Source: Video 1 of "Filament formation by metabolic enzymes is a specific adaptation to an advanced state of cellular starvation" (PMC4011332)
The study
The authors use live fluorescence microscopy, mutants and purified protein to ask how the metabolic enzyme glutamine synthetase (Gln1) behaves in budding yeast (Saccharomyces cerevisiae) when the cells run out of energy and nutrients. Gln1 makes glutamine from glutamate and ammonium, using ATP.

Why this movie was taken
It follows Gln1 in living cells over time after starvation begins. The cells express Gln1 tagged with the red fluorescent protein mCherry (apparently from its own gene locus), so brightness shows where the tagged enzyme is. They were washed twice with water and put into phosphate-citrate buffer at pH 6, with no usable nutrients, at time 0. Single panel, shown in greyscale; according to the general methods, images are deconvolved maximum projections of at least 20 optical sections. The printed clock is in minutes and runs from 5 to 190 min over 38 frames, which fits one frame every 5 min. No scale bar is visible in the frames supplied.

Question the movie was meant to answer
Does the distribution of Gln1 inside the cell change after the start of starvation, and if so, when, where and how?

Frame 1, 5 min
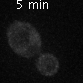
Five minutes into starvation, Gln1 is still spread through the cytoplasm of both yeast cells, a large one and a smaller neighbour that is probably its bud or recently separated daughter. Gln1-mCherry forms a dim, grainy haze in each cell. The large cell has a darker interior, probably a vacuole that excludes the enzyme, with more signal in the cytoplasm along the side facing away from it. The few faint specks, including one in the smaller cell near the junction, barely exceed the grain, so I would not call them assemblies.

In fed cells, Gln1 spends ATP to join ammonium to glutamate, making glutamine for protein and nucleotide synthesis. Work on the purified yeast enzyme shows that its subunits form decamers of two stacked rings, far too small to resolve here, so a diffuse signal fits freely moving, soluble complexes.

Removing nutrients should lower ATP. Because the plasma-membrane proton pump also needs ATP, the cytosol probably drifts toward the buffer's pH of 6. The movie asks whether this stress leaves Gln1 dispersed or relocates it. Redistribution would concentrate signal locally while the surrounding haze dims, whereas degradation would dim the cell without bright sites, although bleaching could mimic that loss.

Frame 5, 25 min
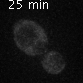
Gln1 stays mostly soluble through the first 25 minutes of starvation: both cells keep a grainy cytoplasmic haze of about the same brightness, so there is no sign yet of large-scale assembly or loss of the enzyme. The large cell's enzyme-poor interior now stands out more clearly, with Gln1 in a rim of cytoplasm around it and a thin strip separating it from a second dim region near the smaller cell. These are probably vacuole lobes. They may be enlarging or rearranging, but without a vacuole marker a slight turn of the cell could give the same view.

A few faint points now rise just above the haze, one on that strip, one at the junction and one in the smaller cell near it. The last resembles the speck seen at 5 minutes but was not consistently distinct in between, so these are only candidate small clusters. If energy and cytosolic pH are already falling, that has not yet been enough to gather most of the enzyme.

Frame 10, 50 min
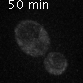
Gln1 remains soluble 50 minutes into starvation: both cells keep a cytoplasmic haze of similar brightness, with no lasting bright site and no clear loss of enzyme. The specks I called candidate clusters at 25 minutes did not persist, so they were probably noise or brief fluctuations.

What changes is the space available to the enzyme. The large cell's probable vacuole now has a sharper edge, with Gln1 confined to a thin rim around it and thicker cytoplasm on the flank and toward the smaller cell. The smaller cell, nearly uniform before, has shown an enzyme-poor interior since about 40 minutes. Starved yeast often fuse or enlarge their vacuoles, which could explain both changes, though cell rotation could contribute. The short, brighter streak at the large vacuole's edge appears only now and may be cytoplasm seen edge-on. If ATP and pH have already dropped, visible assembly must need a larger drop or a slow nucleation step.

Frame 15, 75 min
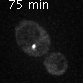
Gln1 has begun to assemble in the large cell. A faint streak appears at about 60 minutes in the cytoplasm beside the vacuole, becomes a distinct straight rod by 65, and is longer and brighter at 70. It formed on the flank opposite the streak I noted at 50 minutes, so that one was not its precursor. The long lag followed by rapid growth at one site suggests rare nucleation, then addition of soluble enzyme. The cytoplasmic rim away from the rod dims by about a tenth while the smaller cell does not, which fits recruitment from the existing pool.

At 70 minutes a second compact spot flashes up at the pole far from the smaller cell and is gone by 75. It may have been a small nucleus that dissolved or joined the rod, but one frame cannot tell. In yeast CTP synthase, early small spots merge into one large structure [PMC8641951].

The rod shape favours ordered stacking of Gln1 decamers, probably bundled side by side, over a disordered clump. By 75 minutes the assembly is a compact, very bright body farther inside the cell. It has probably swung toward end-on view, which would also boost its brightness, though compaction is possible.

The smaller cell remains diffuse, so the same starvation has not yet triggered visible assembly there, perhaps because nucleation is a chance event or its cytosol has changed less.

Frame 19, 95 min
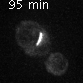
The large cell keeps building its Gln1 assembly, now a thick filament about a third of the cell's length. The compact body at 75 minutes is a short rod again by 80, which supports the end-on view over compaction. It keeps that length at 85, then about doubles by 95, although tilt in the projection may account for some of that. The brief dimming at 85 probably reflects focus or orientation, since the rod is bright again at 90.

The cytoplasmic haze in this cell is fainter by about a fifth, while the smaller cell stays diffuse with similar brightness. That contrast favours recruitment of soluble enzyme over bleaching alone, with decamers probably adding to filament ends and to neighbouring filaments in a bundle.

The filament also shifts across the cell to the opposite side of the probable vacuole, so it does not seem firmly anchored. At 95 minutes it bows around the vacuole's edge, perhaps bent by the confined cytoplasm. No second assembly persists, as expected if growth on the first outcompetes new nuclei. That is not a fixed rule, since in another recording of the same strain and treatment some cells hold two or more filaments.

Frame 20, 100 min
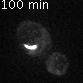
The large cell's Gln1 filament is mobile and flexible. In five minutes it swings through most of a right angle, from the flank of the probable vacuole to the cytoplasm on the side toward the smaller cell. Its concave side faces the enzyme-poor interior in both positions, which strengthens the idea that the vacuole and cell edge force it to bend. The cytoplasm and dark interior have also rearranged, so the filament may have been carried along as the cell's contents or the whole cell turned, rather than moved by a motor.

Its projected length barely changes, but it looks thicker. That would fit more filaments joining the bundle side by side, although saturation and a broader face turned toward the view could also widen it.

Soluble Gln1 still fills the remaining cytoplasm, so recruitment is incomplete. The smaller cell has only faint, uneven haze and no clear assembly, so the two cells remain out of step.

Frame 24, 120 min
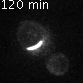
The large cell's Gln1 filament is still lengthening, at about the pace of its first half hour. Its projected length rises by roughly two fifths over these 20 minutes, in uneven steps, and it now spans nearly half the cell; tilt may contribute to single steps. Its width hardly changes, so the thickening seen at 100 minutes has lasted, and enzyme added since then has gone mainly into length.

Its movement has slowed to a gradual turn along the probable vacuole, with the concave side still facing the enzyme-poor interior. A longer, stiffer bundle wedged between vacuole and cortex would have less room to swing, though settling of the cell itself could look the same.

The haze in the large cell is fainter, as expected if soluble decamers keep joining the filament. However, the smaller cell has dimmed by a similar fraction without forming an assembly, so bleaching or slow enzyme loss probably accounts for much of the decline over this interval. This weakens haze dimming alone as evidence for recruitment; the growing filament remains the stronger evidence.

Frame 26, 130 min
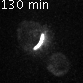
The large cell's Gln1 filament keeps sliding and turning around the probable vacuole, but shows no clear net lengthening in these 10 minutes. It turns by about 30-35°, and its concave side still faces the enzyme-poor interior. This renewed movement weakens my suggestion at 120 minutes that the filament was becoming wedged. It probably lies loose in the thin cytoplasm and moves as the vacuole and surrounding contents shift, although rotation of the cell could add to this.

The filament looks shorter and more sharply curved at 125 minutes, then opens out to about its earlier projected length. Flexing of an elastic bundle would fit, but so would tilt, so I would not read this as disassembly and regrowth. The filament looks slightly wider, so enzyme may now be adding to the sides of the bundle more than to its length. Haze on the convex side hugs the bright filament and is probably mostly its blur; the rim away from the filament, a better guide to soluble Gln1, has dimmed further.

The smaller cell's enzyme remains dispersed in uneven cytoplasm around a dimmer interior, with no assembly.

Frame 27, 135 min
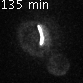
The large cell's Gln1 filament turns faster, by about 35-40° in five minutes compared with 30-35° over the previous ten, and slides away from the smaller cell. It also straightens, though its shallow concave side still faces the enzyme-poor interior. Partial straightening as its position changes would suit an elastic bundle whose bend depends on the space between vacuole and cortex, but tilt could flatten the curve too. Drift of the cell's contents or turning of the whole cell could both carry it.

The filament appears about a tenth longer, too little to separate growth from a flatter view. Its end farther from the smaller cell is now narrower than the other half, perhaps because fewer filaments reach that far in the bundle, or because that end is tilted.

The broad glow along the convex side spreads past the cell's edge, so at least part of it is blur from the filament or movement of the cell during the stack, not soluble enzyme. A dim rim of Gln1 on the opposite side of the cell shows that recruitment is still incomplete. The smaller cell still has no assembly.

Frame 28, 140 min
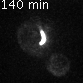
The large cell's Gln1 filament bends sharply instead of continuing its fast turn. Its middle bows toward the cortex and the end nearer the smaller cell hooks in around the probable vacuole, reversing the straightening seen at 135 minutes. Such quick, reversible changes in curvature suit an elastic bundle pressed between vacuole and cell edge, although a changed viewing angle could exaggerate the bend.

The bright part looks about a quarter shorter and somewhat wider, and a dim tail now continues from its far end, the end that was already narrower. The tail makes up much of the lost length, so I would not call this disassembly. It probably marks a portion tilted out of focus or moving during acquisition; a thinner bundle tip is also possible.

The glow beyond the convex side is weaker than at 135 minutes. Because it reaches past the cell's edge, its fading probably reflects a shift of the cell or focus and says little about recruitment. The smaller cell's enzyme remains dispersed.

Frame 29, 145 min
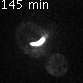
The large cell's Gln1 filament swings back toward the smaller cell, turning about 65° in five minutes and sliding along the probable vacuole with its concave side still facing the enzyme-poor interior. This reverses its outward slide at 135 minutes, so the motion looks more like passive wandering than directed transport. The smaller cell barely changes position, so the two cells did not turn together; moving cytoplasm, or the large cell turning alone, could carry the filament.

The hook at 140 minutes has partly opened, as expected of an elastic bundle, and the bright length recovers by about a tenth, which tilt alone could give. If I have followed the ends correctly, the narrower end is now the broader one, so the taper at 135 minutes was probably tilt rather than fewer filaments.

Glow again follows the convex side, but it travels with the filament and is at least partly its blur. Farther from the filament the cytoplasmic rim is dim, at about half its brightness before assembly began, so the soluble pool has probably shrunk. The smaller cell has lost less, and its enzyme remains dispersed.

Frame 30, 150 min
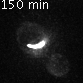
The large cell's Gln1 filament settles against the probable vacuole. It turns only about 5-10°, against roughly 65° in the previous five minutes, and edges toward the smaller cell. Its curve now follows the rim of the enzyme-poor interior, as expected of an elastic bundle held in the thin layer of cytoplasm beside the vacuole.

The filament appears about 15-20% longer, with most of the gain at its narrower end. This roughly recovers the length that seemed lost at 140 minutes, so the bundle has probably tilted back toward the image plane; five minutes of renewed lengthening would be a less likely explanation. It is not much longer than at 120 minutes but about a third wider. Added Gln1 therefore seems to be thickening the bundle, although a brighter filament also blurs wider.

The haze at its broader end could be part of the bundle lying out of focus, and the glow on the convex side moves with the filament, so neither shows how much soluble enzyme remains. A faint rim elsewhere indicates that some does. The smaller cell shows a few faint specks and a dimmer pocket near the junction, but still no clear filament.

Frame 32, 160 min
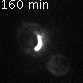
The large cell's Gln1 filament was only pausing at 150 minutes, not settling. It turns by roughly another 10° by 155, then about 50° in the last five minutes, so one end points away from the smaller cell and the other hooks in around the probable vacuole. This stop-and-go motion fits a loose bundle pushed by shifting contents, or a large cell that turns from time to time. The smaller cell stays in place.

The filament looks about a tenth longer at 155, then about a quarter shorter and somewhat more bent. A loss that large within five minutes, in a filament that stays equally thick and bright, is likelier to be tilt over the vacuole than disassembly. Faint wisps beyond the far end could be out-of-focus bundle or soluble enzyme. The haze along the convex side travels with the filament, as its own blur would, so it does not show where the cytoplasm went.

The smaller cell's specks at 150 and rim patches at 155 do not last, so its Gln1 remains dispersed.

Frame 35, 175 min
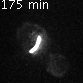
The large cell's Gln1 filament unbends and recovers its projected length, which supports tilt rather than disassembly behind its shortening at 160 minutes. By 165 the hook has opened and the filament looks about a fifth longer; the length then stays nearly constant through 175. Regaining that much at once, then stopping, suits a bundle tipping back toward the image plane better than a burst of growth.

The filament barely turns until 170, when it is straightest, then swings about 20-25° and curves again around the probable vacuole. Bending without lasting change in length is what an elastic bundle would do as its surroundings shift.

A gap still separates its convex side from the cell edge, so the filament is not pressed along the cortex; the haze there is at least partly its own blur. Away from the filament, the rim has fallen to less than half its brightness before assembly, a larger loss than in the smaller cell, so most of the large cell's soluble Gln1 has probably been recruited or bleached. Faint patches beside the far end, changing from 170 to 175, are probably cytoplasm over or between vacuole lobes rather than new assemblies. The smaller cell keeps only a dim rim and uneven haze, still unassembled nearly three hours into starvation.

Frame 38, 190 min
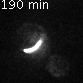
At 190 minutes, Gln1 in the large cell is still held in one flexible filament that has neither fragmented nor dissolved. The filament turns by about 25-30° in all, in unequal steps, as one end hooks inward at 180 and then opens again. It ends as a smooth arc around the probable vacuole, as an elastic bundle carried by shifting cytoplasm would.

Its bright length dips by about a tenth at 180, then recovers and ends about a tenth greater than at 175, just over half the cell's length. Slow growth is possible, but unbending and tilt could suffice. A dim tail beyond one tip, like that at 140, is probably out-of-focus bundle or soluble enzyme. The glow around the filament spreads beyond the cell's edge and is at least partly blur. The rim away from it keeps only about a third of its brightness before assembly, so little soluble Gln1 seems to remain.

The smaller cell's Gln1 stays dispersed, at about half its early brightness. Starvation is thus followed by a lag of about an hour, then a single lasting assembly, but in only one of two cells. Nucleation is probably the rare step; whether falling ATP or pH triggers it cannot be judged here.

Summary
Gln1, which spends ATP to make glutamine, changes from a dispersed enzyme to a single large assembly in one of two starved yeast cells. Through 50 min it is diffuse in both cells and excluded from probable vacuoles. In the large cell a faint streak appears at about 60 min and is a distinct rod by 65. By 95 min it is a filament about a third of the cell's length, and by 120 nearly half. Lengthening then slows and is hard to separate from tilt, while the bundle widens by about a third by 150 min. The filament bends and wanders around the vacuole but stays intact to 190 min. Haze away from it falls by about two thirds; the smaller cell loses about half of its signal without assembling.

The likely process is rare nucleation, then stacking of soluble decamers into bundled filaments. Falling ATP and cytosolic pH are plausible triggers: energy depletion acidifies yeast cytosol [PMC4850707], but neither was measured here. Other work reports that Gln1 is inactive in these filaments [PMC13142944]; this movie shows neither activity nor recovery.

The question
Yes, Gln1's distribution changes, but only in the large cell. The movie clearly shows when and where: diffuse cytoplasmic enzyme at 5–50 min, a first streak near 60, a rod at 65–70, and a cytoplasmic filament beside the probable vacuole from 80 to 190. It answers "how" only partly. Gln1 gathers at one site and the assembly elongates, then thickens. Recruitment from the soluble pool is supported up to 95 min, when the large cell's haze fades and the smaller cell's does not; later both dim, perhaps through bleaching. Stacking of decamers cannot be resolved. With two cells and no fed control, the movie cannot show how common the change is or prove that starvation, rather than handling or imaging, causes it.

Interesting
1. Only the large cell assembles Gln1. Chance nucleation, lower Gln1 concentration, or less acidification in the smaller cell could explain this. The difference is certain here, its cause is not. In the paper's second recording of the same treatment most cells assemble, some by about 15 min and others only near 50, and some hold two or more filaments, so a scattered lag is usual and a single filament is not a rule. Test: image many mother–daughter pairs with a pH sensor and measured Gln1 levels.

2. The filament swings about 80° in five minutes (95–100 min) and 65° in another five (140–145 min), and bends around the dark interior. Filaments in the second recording mostly turn only a few degrees per five minutes, and acidified, energy-depleted yeast cytoplasm becomes more solid-like [PMC4850707], so this mobility is unusual. It could reflect vacuole movement, local fluidity or, perhaps most simply, rolling of the whole cell. Test: fast 3D imaging with vacuole, cell-wall and tracer-particle markers.

3. The filament thickens after lengthening slows. This resembles yeast CTP synthase, whose single filaments form first and bundle later in vitro [PMC8641951]. I am only moderately confident, because a saturated, brighter filament also blurs wider, and its glow, which spreads past the cell's edge, hides how much soluble Gln1 remains close to it. Test: quantify unsaturated 3D stacks, bleach part of the filament and follow recovery, and compare with electron microscopy at early and late times.

